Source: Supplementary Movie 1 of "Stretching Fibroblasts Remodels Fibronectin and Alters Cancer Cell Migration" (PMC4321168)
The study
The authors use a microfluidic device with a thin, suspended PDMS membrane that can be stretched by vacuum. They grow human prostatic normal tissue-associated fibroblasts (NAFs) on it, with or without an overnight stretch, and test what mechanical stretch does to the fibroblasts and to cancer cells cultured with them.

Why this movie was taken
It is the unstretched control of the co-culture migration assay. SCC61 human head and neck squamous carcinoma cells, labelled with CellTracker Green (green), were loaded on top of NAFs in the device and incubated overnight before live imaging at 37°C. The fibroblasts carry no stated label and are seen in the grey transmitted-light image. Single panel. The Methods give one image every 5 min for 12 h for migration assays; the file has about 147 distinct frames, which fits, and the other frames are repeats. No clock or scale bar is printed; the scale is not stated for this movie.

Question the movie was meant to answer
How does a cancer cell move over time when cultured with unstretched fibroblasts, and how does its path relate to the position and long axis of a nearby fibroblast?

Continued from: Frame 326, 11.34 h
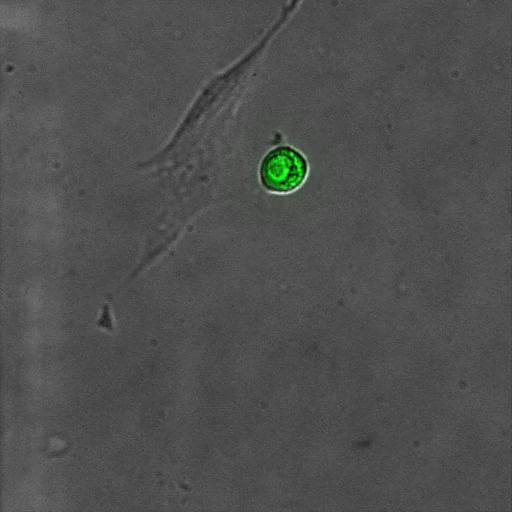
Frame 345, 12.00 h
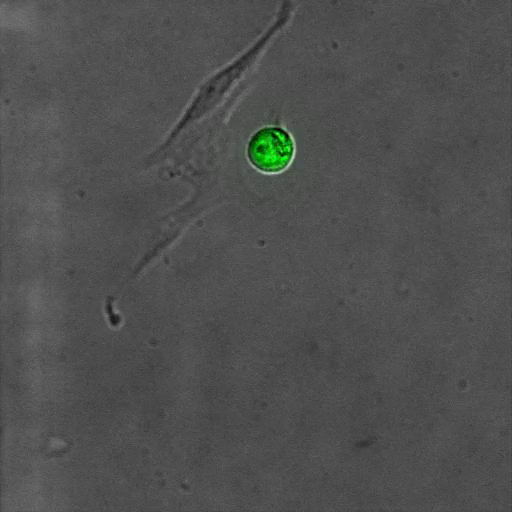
The carcinoma cell ends the movie with another stretch and release, this time along the fibroblast's long axis. It first glides about 0.4 diameter toward the fibroblast, mostly across that axis, while a small flap faces the fibroblast and then disappears. By 11.65 h it is oval and nearly stops, with renewed spikes or ruffles at the pole toward the fibroblast's narrow end. At 12.00 h it is round and has jumped about a third of a diameter that way, consistent with a front grip holding while the opposite pole lets go. The net path still runs more across the axis than along it. Across 12 h, attachment and release explain this stop-and-go, often reversing path better than sustained axial guidance.

The fibroblast's former long edge withdraws into a deep notch from 11.65 h, sharpest at 12.00 h, probably as lamella contracts between adhesions. Its tail tip compacts, then elongates and shifts slightly bodyward; no clear link remains visible, so a residual tether or detached fragment is possible.

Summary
The SCC61 cell moves by a repeated grip-and-release cycle. It extends spikes or a thin lamella, stretches between opposing attachments, then rounds and moves when one side fails. CellTracker shows its body but not its adhesions, so that mechanism is inferred. Loss of the outer grip probably explains the returns toward the fibroblast or its folded end (2.13, 2.79, 3.73, 6.73, 10.08 h), and loss of the fibroblast-side grip the outward jumps (8.06, 10.78 h). Some moves were smoother, such as the glide by 11.34 h. The cell was round at 0.00, 2.13, 8.06 and 12.00 h but stretched at 4.29 h, so it never kept a stable front.

The fibroblast shifted protrusion from site to site while contracting. Its folded end formed short-lived lobes and tails, branched protrusions followed by 7.40 h, and bipolar extension returned by 10.92 h. It ended slimmer and deeply notched, with a dark tip lacking a visible link. This unstretched fibroblast is thus an active neighbour, not a fixed track.

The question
Partly. The cancer cell takes a stop-and-go, often reversing path beside one fibroblast. The steps I noted add up to roughly nine diameters, but after correction for an early field shift the net move is only about 1.2 diameters. It lies within about 20 degrees of the fibroblast's long axis, toward the narrow end. However, the larger single steps show no preferred direction (median about 48 degrees from that axis), total movement across the axis slightly exceeds movement along it, and almost all the axial gain comes after 8 h. The net direction could therefore be chance or weak bias. In the companion movie with stretched fibroblasts, the tracked cell stays elongated (median aspect ratio about 3.5, against 1.1 here). It moves along its long axis, roughly parallel to the fibroblast lines, from about 3.5 to 7.5 h, then partly turns back. That contrast suggests poor spreading and polarity here, but one tracked cell per movie cannot show that stretch caused it, or exclude guidance here.

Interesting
1. The cancer cell jumps about 0.3 to 0.5 diameter within five to ten minutes, in either direction, as spikes on one side vanish. This could mean that unstable adhesions, rather than lack of force, limit its travel. In soft fibre matrices, failed adhesions are known to release stored tension as sudden cell jumps [PMC6414652]. I am fairly confident of the pattern, less of the cause. Image paxillin and actin every few seconds, then cut single spikes by laser.

2. The fibroblast's faint edge reaches the cancer cell at 8.58, 8.75, 9.24, 9.91 and 10.22 h, before a triangular stretch at 10.36 h and release by 10.78 h. Physical coupling could pull the cancer cell; confidence is low. Pancreatic cancer cells bind fibroblasts through integrin α5β1 on fibronectin [PMC6342997], and cadherins are another candidate. Label both membranes, block each in turn, and measure traction.

3. The fibroblast's tail thins from about 10.6 h, its link to the dark tip is barely visible by 11.34 h, and none is visible at 12.00 h. The tip may be a detached fragment or sit on a thin tether; confidence in detachment is low. A membrane dye with longer high-resolution imaging would distinguish them, and photobleaching a cytoplasmic marker would test continuity.

